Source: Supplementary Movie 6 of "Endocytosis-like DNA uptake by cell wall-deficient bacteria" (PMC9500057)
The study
The authors work with L-forms of the filamentous actinomycete Kitasatospora viridifaciens, cells that proliferate without a cell wall. They ask whether and how such cells take up DNA and other material from outside, and examine vesicles found inside the cells.

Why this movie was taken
To follow internal vesicles in live L-forms over many hours. The strain is alpha pRed*, which makes mCherry in the cytoplasm; an internal vesicle is recognised as a region lacking mCherry. Cells were resuspended in fresh LPB medium, settled in a glass-bottom well and kept at 30 °C, with no drug treatment stated. Left: brightfield, with a white arrow (not explained in the caption, presumably marking the cell to follow). Right: mCherry (red). Imaged on a Lionheart FX widefield microscope, 60× air. Z-stacks (0.5 µm steps, 5 µm total) were taken every 15 min for 17.5 h; the clock shows h:min. Scale bar 5 µm.

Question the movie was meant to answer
What happens over time to a vesicle inside an L-form, and does the mCherry-free region change?

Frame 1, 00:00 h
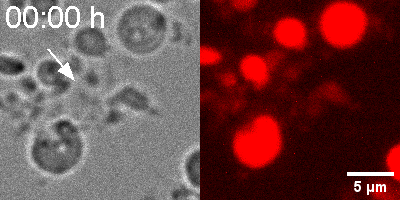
These are L-forms of *Kitasatospora viridifaciens*, cells bounded by a membrane with no peptidoglycan wall. Without a wall to resist turgor, they depend on an osmotically supportive medium and round up, here mostly into spheres of about 3 to 5 µm instead of the hyphae this species normally grows as. In other L-forms, proliferation needs no FtsZ-based division: excess membrane synthesis makes the surface bud, bleb or fold. The same flexibility could let membrane fold inward and pinch off, enclosing medium in an internal vesicle. mCherry fills the cytoplasm, so such a vesicle should exclude it, and the movie asks whether that exclusion lasts.

At the start, most of the larger cells hold abundant mCherry, implying intact membranes. Smaller, irregular bodies nearby carry little, and are probably lysed remnants or small fragments. The large lower cell is not a simple sphere: its mCherry outline is notched on one side, beside a dark, rounded lobe in brightfield. That could be an infolding, a vesicle at the edge, or a bud pressed against the body. Other cells have internal brightfield structure but no clear mCherry gap; the signal is saturated, and cytoplasm above and below could mask a small vesicle. No enclosed mCherry-free region is certain yet.

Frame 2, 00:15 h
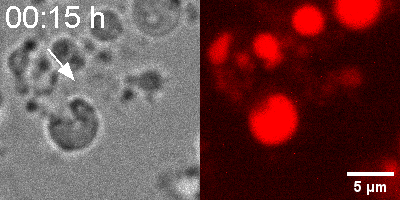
The large L-form keeps its indentation. In brightfield a pale region still cuts into the body, now bordered by a dark lobe that curls around one side, so this is a lasting fold or compartment and not a passing wobble of the membrane. The mCherry notch at the same place looks shallower, with weak signal at its edge. A thin layer of cytoplasm may now overlie the gap, as when a fold begins to close into a vesicle, but a slight rotation or focus change in this wall-less cell would look the same. Closure is not shown.

Neighbouring cells keep strong mCherry and move largely together with the large cell, so most of this displacement is drift of the field, not motility. The faint irregular body has changed from a wedge to a more compact lump while remaining mCherry-poor, which fits a soft, loosely held fragment or remnant. No cell in view clearly divides or lyses.

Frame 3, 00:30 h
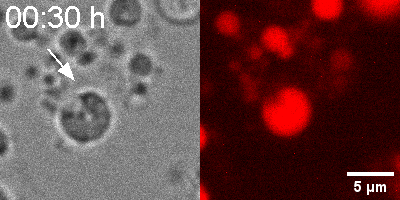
The large L-form still holds a compartment at its edge that excludes cytoplasm, and it looks closer to enclosing it, perhaps as flexible membrane draws together around the mouth of the fold. In brightfield the body has a rounder outline, and the pale cleft that opened broadly to the outside is now a rounded pale patch near the edge, with the dark lobe on its inner side. mCherry over the patch is about a quarter weaker than elsewhere near the edge, even though the signal is still partly saturated, so cytoplasm there is thin or displaced. A narrow opening could persist, and a turn of the cell could hide it, so a sealed vesicle is not proven. The small bright spot deeper in the cell was already present at 00:00, so it is not what remains of the cleft. It has no matching mCherry gap, but saturation and overlying cytoplasm could conceal one.

The mCherry-poor body nearby has rounded into a near-sphere, with a small dark granule beside it. That favours a membrane-bound cell or vesicle with little mCherry over the collapsed remnant suggested earlier. Another neighbour keeps its small mCherry-containing lobe, either a bud or a touching cell; no separation is seen.

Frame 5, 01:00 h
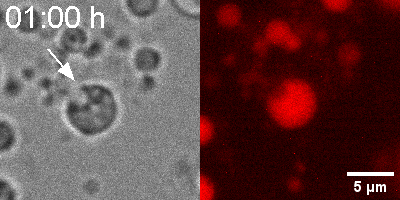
The large L-form keeps a peripheral compartment that mostly excludes mCherry, and its membrane is probably still flexing around it. At 00:45 the pale region looked like a rounded pocket behind a nearly continuous rim; by 01:00 that rim is faint or interrupted, and the pocket seems to meet the medium again. This weakens my earlier reading of steady closure: a thin-walled vesicle against the cell edge, or an infolding with a narrow mouth, fits equally well, and rotation or focus could switch between these views.

mCherry dims in most cells together, which points to bleaching more than leakage or lost expression. With less saturation, the edge deficit persists, but the small bright spots deeper in the cell still show no clear mCherry gap. They may be small vesicles masked by out-of-focus cytoplasm, or refractile inclusions.

The small bodies nearby rearrange, so they are loosely held. The neighbour's lobe stays beside it without clear separation.

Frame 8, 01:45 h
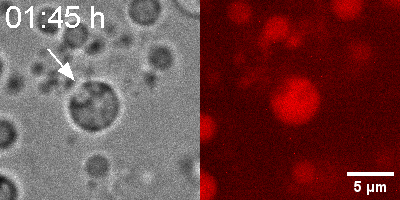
The large L-form now most likely carries an internal vesicle pressed against its membrane. From 01:15 onward the pale pocket stays rounded, and by 01:45 a thin, nearly continuous rim separates it from the medium. That persistence makes the apparent reopening at 01:00 more likely a change of view than an opening pocket. mCherry stays weaker there but not absent, as expected if cytoplasm lies above or below the vesicle; a narrow mouth remains possible. The cell barely changes size, so it shows no obvious swelling or loss of volume.

The neighbour's lobe now looks largely separate from its round body in both channels, either a detached bud or a touching cell that moved away. Below, a cell with weak mCherry comes into focus after 01:15, so it settled or drifted in and did not grow there.

Extracellular mCherry signal rises, first as haze near the large cell, then field-wide. Lysis elsewhere could release mCherry, but out-of-focus cells or display scaling could do the same; no cell visibly bursts.

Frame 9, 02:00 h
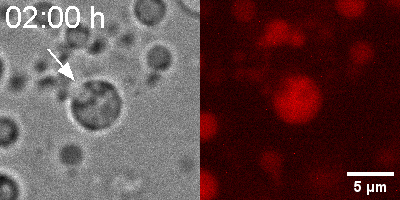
The large L-form keeps its peripheral compartment, and its cytoplasm still has not refilled the space. The pale pocket stays in the same sector, and mCherry there remains about 17% below the rest of the cell's edge, as it was through the haze at 01:45. The outer rim looks faint again in brightfield, so a thin-walled vesicle against the membrane remains likely, but a narrow connection to the medium is not excluded. The cell's diameter holds at about 5.4 µm, with no sign of swelling or bursting.

Because the extracellular mCherry haze fades within one interval while the cells also dim, lasting mCherry release from lysis now looks less likely than out-of-focus light or changing signal scaling.

The weakly fluorescent cell below moves about 3 µm while the large cell barely shifts, so it is unattached and probably carried by Brownian motion or local flow. The neighbour's lobe again touches its round body in mCherry, so the separation I noted is uncertain.

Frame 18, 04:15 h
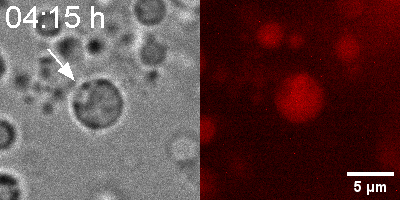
The large L-form appears to have retained its vesicle, now more convincingly enclosed. From 02:45 onward a nearly continuous rim separates the rounded pale pocket, about 1 µm wide, from the medium, and it stays in the same sector at the cell edge. Over two hours of that arrangement favours a vesicle under the membrane over the open cleft I kept as an alternative, though a narrow mouth could escape detection.

The vesicle goes on excluding cytoplasm. As the cell dims the mCherry gap is harder to see in any one frame, but averaged over 02:15 to 04:15 mCherry over the pocket stays about 20% below the rest of the edge. So small a vesicle, with cytoplasm above and below it, would be expected to give only a partial gap in widefield, so there is no sign that mCherry has entered the lumen. The cell's mCherry falls until about 03:15 and then levels off, so synthesis may be replacing what is bleached. The smaller pale spots deeper inside lose contrast after 02:45, so they may have moved out of focus or changed content. Cell diameter stays near 5.4 µm, showing no net growth.

The weakly fluorescent cell below is gone by 02:30, confirming it was loose. The neighbour's lobe looks separate at 03:30, merges at 04:00 and separates again, which fits a loosely associated cell better than progressive budding.

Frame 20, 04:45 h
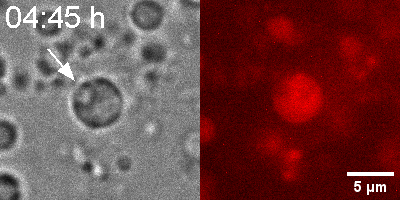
The large L-form still holds its vesicle, which reads as a small rounded compartment about 1 µm wide, bordered by a dark inner margin and a continuous outer rim. That supports enclosure beneath the membrane. mCherry in this sector is still about a quarter lower than around the rest of the edge, so the vesicle still displaces cytoplasm. The slight brightening there accompanies a rise across the whole cell and the background, so it is not evidence that mCherry is entering the lumen.

A second pale spot deeper in the cell sharpens at 04:30 and fades by 04:45. The earlier loss of such spots therefore more likely reflects movement through the focal plane than a lasting change in content.

Small mCherry-containing bodies gather below the large cell by 04:45. They are probably small L-forms or membrane-bound fragments that drifted in: no bud or tether links them to the large cell, whose diameter is unchanged. Out-of-focus bodies like these could also supply much of the haze, and no cell visibly lyses.

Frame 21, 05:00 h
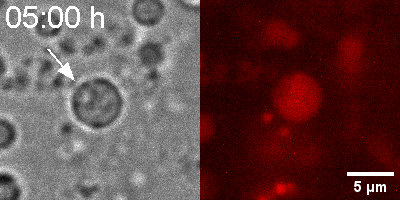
The large L-form keeps its vesicle in the same sector beneath the membrane. Its pale lumen stands out as well as it did at 04:45, although the rest of the interior looks more mottled, probably because material in the cytoplasm has shifted in depth. mCherry fills a nearly round outline but is still about 15% lower on the vesicle side. Cell and background dim together, so nothing here indicates mCherry entering the lumen. The diameter is unchanged, so the cell is neither visibly growing nor losing volume.

The small mCherry-containing bodies below have dispersed: a bright pair now lies several micrometres away, and a single small body sits close to the large cell's lower flank. Their identities cannot be traced across 15 minutes, but such rapid rearrangement supports loose, drifting L-forms or fragments. The body at the flank could be mistaken for a bud, yet the large cell's membrane shows no protrusion toward it.

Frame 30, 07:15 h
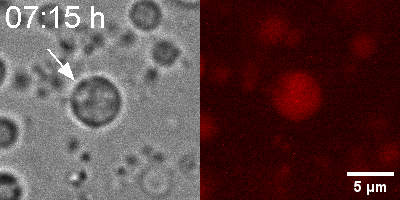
The large L-form keeps its vesicle through another two hours with no sign of fusing back to the outside. From 05:30 to 07:15 a pale, rounded lumen about 1 µm wide sits in the same sector beneath a continuous cell margin, dipping in contrast only briefly. mCherry over it stays 12 to 24% below the rest of the edge in every frame, so the lumen has not filled with cytoplasm. The diameter stays near 5.4 µm, so volume appears stable, without visible growth.

The cell's mCherry holds nearly level until about 06:15 and then begins to fall, as if bleaching were outpacing synthesis.

Nearby small bodies disperse and their mCherry weakens as the haze thins, supporting my view that such bodies supplied much of it. A round cell beside the large one is there at 06:30 and 06:45 and then gone, so it was drifting. The neighbour that once carried a lobe looks irregular at 05:30, then rounder, either membrane relaxing or a loose companion moving off; division is not shown.

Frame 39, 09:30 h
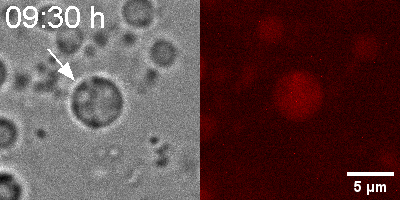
The large L-form still holds its vesicle, and the boundary appears stable: from 08:00 through 09:30 a compact pale lumen about 0.9 to 1 µm wide stays in the same sector, flanked inward by a dark band of cytoplasm or membrane. The cell remains close to 5.4 to 5.5 µm across, with no clear growth, swelling or fusion of the vesicle with the outside.

The lumen still excludes cytoplasm. By eye mCherry now looks like an even disc, but averaged from 08:00 to 09:15 it is about 14% lower over the pale lumen, only slightly less than in the hours before, while a cap of cytoplasm beside the vesicle is brighter than the rest. Cytoplasm above and below so small a vesicle would be expected to hide most of the gap in widefield, so the vesicle's membrane is probably still intact and keeping mCherry out. The cell and its neighbours dim together, most simply through bleaching.

A neighbour looks irregular at 08:30 and rounder by 08:45, suggesting a passing contact or membrane flexing, not division. The pale-cored round body below is gone by 08:00, probably by drifting away.

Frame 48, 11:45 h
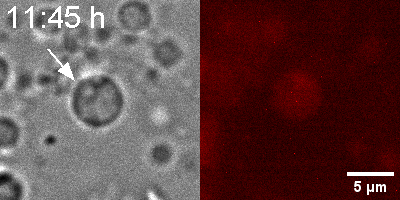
The large L-form still holds its vesicle, with no sign of fusion to the outside or collapse. The pale lumen, about 0.9 µm wide, stays beneath a continuous margin from 09:30 to 11:30, then loses some contrast at 11:45. A bright out-of-focus body lies against that side of the cell at 11:45 and could cause the loss. After 10:30 the lumen creeps along the membrane by about half a micrometre without moving away from it, as a free vesicle in fluid cytoplasm could. A second pale spot, just as close to the membrane on the opposite flank, sharpens around 10:15 to 10:30. mCherry is about 10% low there too, so it is probably a second vesicle, and its later fading a move in depth.

The main lumen still excludes mCherry. The signal is too dim to judge in a single frame, but averaged from 09:30 to 11:15 it is about 15% lower over the lumen, and about 20% lower at 11:30 to 11:45. The gap follows the lumen as it moves, which ties it to the vesicle and argues against mCherry having entered. The diameter holds near 5.5 µm, so the overall dimming comes without visible volume change and is probably bleaching, although falling mCherry production could contribute.

Small bodies nearby disperse, and a dark round body about 2 µm wide, present by 10:45, stays below the cell, having probably drifted in and settled.

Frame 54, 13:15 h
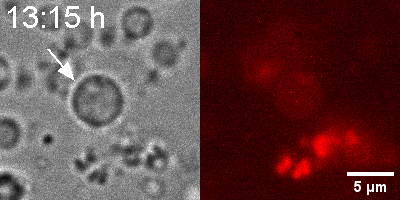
The large L-form still holds its vesicle, but the vesicle is on the move and becoming harder to see. The lumen is crisp again at 12:00 and 12:15, so its fainter look at 11:45 was transient. From 12:30 it softens into a paler patch and travels farther along the inside of the membrane, by almost 1 µm in all since 10:30, while keeping the same distance from the surface. It also looks slightly narrower, about 0.8 µm, so it may be shrinking, although a shift in depth could look the same. The margin stays smooth and the diameter near 5.5 µm, so no rupture or expulsion is visible.

mCherry is now a barely visible disc. Over the lumen it is still clearly low at 12:00 and 12:15, by about a quarter, then only some 5 to 10% low once the patch softens, so exclusion is weakening or harder to detect. Brightly fluorescent small bodies, in clumps below the cell from 12:30, show that mCherry remains detectable, so the resident cell has truly dimmed, through bleaching or reduced synthesis. The clumps rearrange every 15 minutes and have no tether to the large cell, so they probably drifted in. They may be less-bleached L-form progeny or fragments; their lobed shapes alone do not show division.

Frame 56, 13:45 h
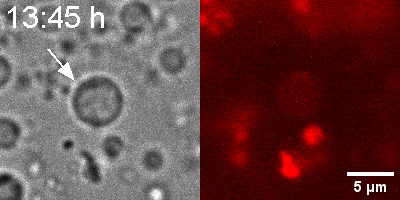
The large L-form loses its vesicle between 13:30 and 13:45, most likely because the vesicle's membrane ruptures or collapses. At 13:30 the pale lumen still lies under the cell membrane; at 13:45 a dark band of cytoplasm fills that sector and the whole interior is rearranged into a new mottled pattern. The cell's outer edge and a settled neighbour look the same in both frames, so a change of focus does not explain it. The vesicle could have slipped out of view within the cell, but its earlier fadings left the pale lumen traceable under the membrane, whereas here its place is taken over in one step.

The cell itself survives: its margin is smooth and its diameter changes by no more than about 1%. The mCherry gap, already shallow, is no longer seen where the lumen last lay, as expected if cytoplasm moved in, although the disc is very faint. Where the contents went cannot be told. The lumen was under 1% of the cell's volume, so spilling into the cytoplasm or escaping through the surface would leave cell size and mCherry almost unchanged.

Below it, the mCherry-rich clumps give way to a round body about 2 µm wide and a bent, club-shaped one. These could be wall-less cells deforming or regrouping, but 15-minute gaps prevent tracing them, so neither fusion nor division is shown. The round body lies near the large cell without a visible tether, so it is more likely a drifting neighbour than a bud.

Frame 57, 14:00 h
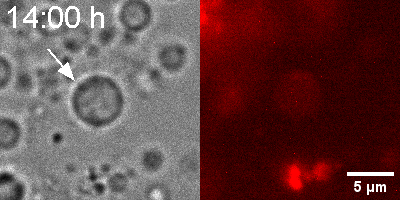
The vesicle has not come back, so its loss was not a one-frame flicker. The large L-form stays intact, with a dark band of cytoplasm still lying under the membrane where the lumen was, and the same newly mottled interior as at 13:45. A vesicle that had only moved in depth might have begun to reappear. Its margin is smooth and its diameter unchanged, so the cell tolerates the loss. Its mCherry disc is very faint, but shows no gap at the old site of the lumen.

A round mCherry-containing body like the one near its lower flank now lies about 4 µm farther away and looks fainter. If it is the same body, this supports a loose neighbour over a bud. The club-shaped body has given way to a cluster of small dark granules with an elongated mCherry signal. It may have been a loose clump that rearranged, or a cell that fragmented; 15-minute gaps cannot separate these.

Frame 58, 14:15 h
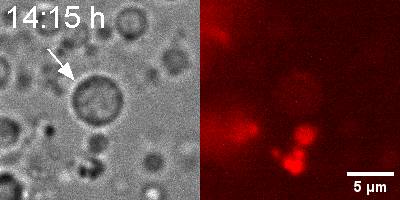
The large L-form stays intact without its vesicle: no pale lumen lies under the membrane in the old sector, and the mottled cytoplasm keeps the arrangement it took at 13:45. Its margin is smooth and its diameter is still near 5.5 µm. Its faint mCherry disc has no gap where the lumen was, as expected if cytoplasm now fills that space.

The small neighbours do move. A round mCherry-containing body about 2 µm wide now sits just below the large cell, separated from it by a narrow gap. If it is the body seen farther away at 14:00, it has drifted back almost 5 µm, and its brighter signal may simply reflect better focus. That return again favours a free L-form over a bud. The granule cluster beside it has rearranged into a lobed clump and still holds the strongest mCherry, so it is more likely a group of membrane-bound bodies that retain cytoplasm than the fragmented, leaking cell I considered at 14:00.

A diffuse mCherry glow to one side is probably an out-of-focus cell; no cell visibly lyses.

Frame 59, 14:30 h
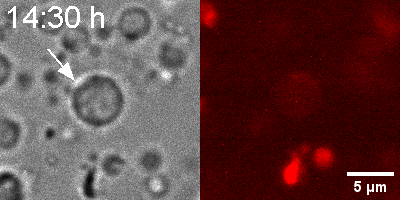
The large L-form is still intact and still lacks its vesicle: an hour after 13:30 no pale lumen has returned beneath the membrane, where dark cytoplasm remains. The outline is smooth and the diameter stays near 5.5 µm. Averaged over the frames since 13:45, its barely visible mCherry shows no deficit at the old site, in contrast to the hours before.

The round mCherry-containing body has moved off, leaving a gap of about 3 µm with no tether, which again fits a free L-form rather than a bud. A pale notch now cuts into it in brightfield, perhaps a membrane fold or small vesicle, or a different side turned into view; its mCherry shows no matching gap.

The lobed clump has given way to a dark, elongated body about 3 µm long, still with the strongest mCherry. If it is the same material as the club-shaped body at 13:45, it is probably a cohesive group tumbling and flexing, which further weakens fragmentation.

The diffuse glow is largely gone, as expected if an out-of-focus cell drifted away.

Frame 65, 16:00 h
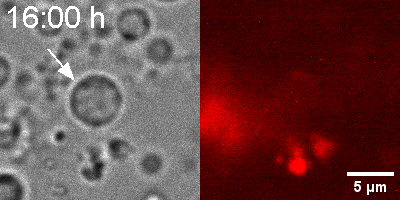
The large L-form remains intact, and no vesicle re-forms. A weak pale patch appears at times in the old sector, but it is about half as distinct as the former lumen, no clearer than the texture elsewhere in the cell, and has no mCherry gap: averaged over 15:00 to 15:45 the signal there matches the rest of the edge to within a few percent. The outline is smooth and the diameter holds near 5.5 µm. Its mCherry disc, faint through 15:45, is almost lost at 16:00.

The mCherry-rich clump now looks like several small bodies joined flexibly. It curls at 14:45, opens into a lobed chain by 15:15, straightens into a bent rod at 15:45, then gathers again. It stays together while its lobes keep mCherry, so linked wall-less progeny or adhering fragments fit better than a cell breaking up. The round body stays within a few micrometres of it, perhaps loosely associated.

At 16:00 a diffuse mCherry glow covers a neighbour whose outline looks disrupted. That neighbour had little mCherry to release, so an out-of-focus cell passing over it is likelier than lysis.

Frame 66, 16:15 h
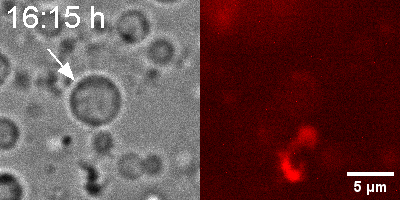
The large L-form remains intact and still without its vesicle. Faint mottling persists in the cytoplasm, with no distinct lumen under the membrane; the margin is smooth and the diameter stays near 5.5 µm. Its mCherry disc is too faint in this single view to add anything.

The neighbour that looked disrupted at 16:00 now has a smooth, round outline, and the mCherry glow over it is gone. This supports a passing out-of-focus cell and argues against lysis.

The mCherry-rich clump uncurls again into a bent chain, with mCherry running along its length, as expected of flexibly joined bodies. The round body moves almost 2 µm to lie just below the large cell. A weak mCherry bridge links it to the chain, possibly a thin tether, but brightfield shows none and blur could create it.

A pale, mCherry-poor body now touches a small dark neighbour. It probably drifted in; budding is not shown.

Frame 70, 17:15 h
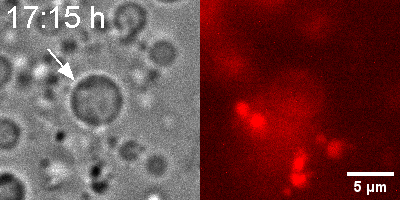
The large L-form stays intact, and no vesicle is visible in it: the pale patches left in its mottled cytoplasm are no more distinct on the old vesicle side than elsewhere. The margin is smooth and the diameter holds near 5.5 µm. The mCherry glow over it at 17:15 spreads beyond its outline, so it more likely comes from out-of-focus cells than from renewed synthesis or leakage.

The round body keeps company with the mCherry-rich chain. Their centres stay roughly 3 to 4.6 µm apart, as they have since 13:45, while both wander by several micrometres. Moving together for so long favours adhesion or a thin link over chance contact, although no tether is resolved; in Listeria L-forms, newly formed cells can stay joined by thin membrane tubes (PMC5123018). The chain resolves into two main lobes by 16:45 and they remain together, as adhering or linked wall-less cells would; 17:15 shows a similar mCherry-rich pair newly beside the large cell, probably drifted in.

The pale, mCherry-poor body leaves its dark neighbour by 16:30, so that contact was transient. A round neighbour above now shows a pale notch with a dark lobe curling around it, either an infolding or an overlapping body.

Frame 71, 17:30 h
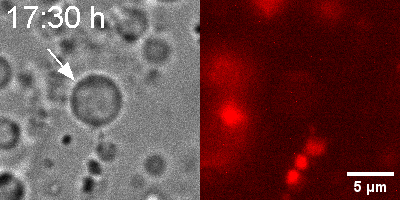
The large L-form ends the movie intact, having outlived its vesicle by almost four hours. Nothing like the former lumen has returned since 13:45: the margin is smooth, the diameter is near 5.5 µm, and only faint texture remains in the cytoplasm. The mCherry glow over it has gone, leaving the cell close to background, which confirms an outside source. Over 17.5 h the vesicle kept mCherry out for at least twelve hours, with a gap that was deepest early, stayed near 15 to 20% for most of that time, weakened after 12:15 and was undetectable once the lumen vanished.

The round body moves about 2.5 µm back beside the two-lobed, mCherry-rich chain, as a partner loosely adhering or held by a thin link would, though none is resolved. The lobes stay together, without visible division. The bright pair beside the large cell is replaced by a single blurred body farther away, consistent with drifting cells.

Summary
Without a cell wall, these L-forms are bounded only by a flexible membrane, which can fold inward and probably pinch off an internal vesicle. The followed cell starts with a notch in its mCherry and a pale cleft in brightfield (00:00). From 01:15, and more convincingly from 02:45, this is a rounded pocket behind a nearly continuous rim, so probably a vesicle under the membrane, though pinching off was not captured. The lumen, about 1 µm wide, stays in one sector until 10:30, then creeps almost 1 µm along the membrane by 12:30, perhaps shrinking slightly. It excludes mCherry throughout: averaged over several frames, the signal there is about 20% low around 02:15 to 04:15 and about 15% low around 06:00 to 11:15. The lumen softens from 12:30, and between 13:30 and 13:45 it is lost in one step while the whole interior rearranges. It does not return by 17:30. The cell never visibly divides or bursts, widening only from about 5.4 to 5.5 µm, while its mCherry fades to background. Small mCherry-rich bodies drift past throughout.

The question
The vesicle persists for more than 13 hours and then disappears, most likely by rupture or collapse between 13:30 and 13:45. The cell's edge and a settled neighbour look unchanged across that step, so focus does not explain it, and earlier fadings left the lumen traceable. The mCherry-free region also changes. It lasts as long as the lumen is distinct, follows the lumen when it moves, becomes shallow from 12:30, and cannot be detected after 13:45, when cytoplasm fills the space. So mCherry probably did not enter gradually while the vesicle was whole. Where the contents went stays open: the lumen was under 1% of the cell's volume, too little to change cell size or dilute mCherry measurably. Sudden loss is not unique to this cell. In another movie of the same strain, a vesicle vanishes between 01:00 and 01:15 while the cell's mCherry outline shrinks by about 6% and its total mCherry is unchanged. That fits contents leaving the cell there, though rounding up could look similar.

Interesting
First, the vesicle's membrane fails without killing the cell. If contents spill into the cytoplasm, material enclosed from the medium, such as DNA, would gain access to it; if they leave through the surface, it would not (rupture: fairly sure; destination: unknown). A dye loaded into the vesicle from the medium, with a membrane dye and frames every few seconds around the loss, would distinguish these.

Second, the cell hardly grows in fresh medium and does not proliferate, although wall-less strains of this species can release progeny by vesiculation, blebbing or tubulation (PMC6279842). It may be arrested or light-damaged (near-constant size: confident; cause: unsure); oxidative damage limits L-form growth in other bacteria (PMC4510147). Its mCherry holds level from about 03:15 to 06:15 before fading, which suggests synthesis first offset bleaching. Unexposed wells and lower light doses would test this, and so would the idea that light helps break the vesicle.

Third, a small mCherry-rich chain bends and regroups from about 13:45, and a round body stays within roughly 5 µm of it to the end, though both wander. They could be incompletely separated progeny or adhering fragments (low confidence, since no tether is resolved). Photobleaching one lobe would test for shared cytoplasm.

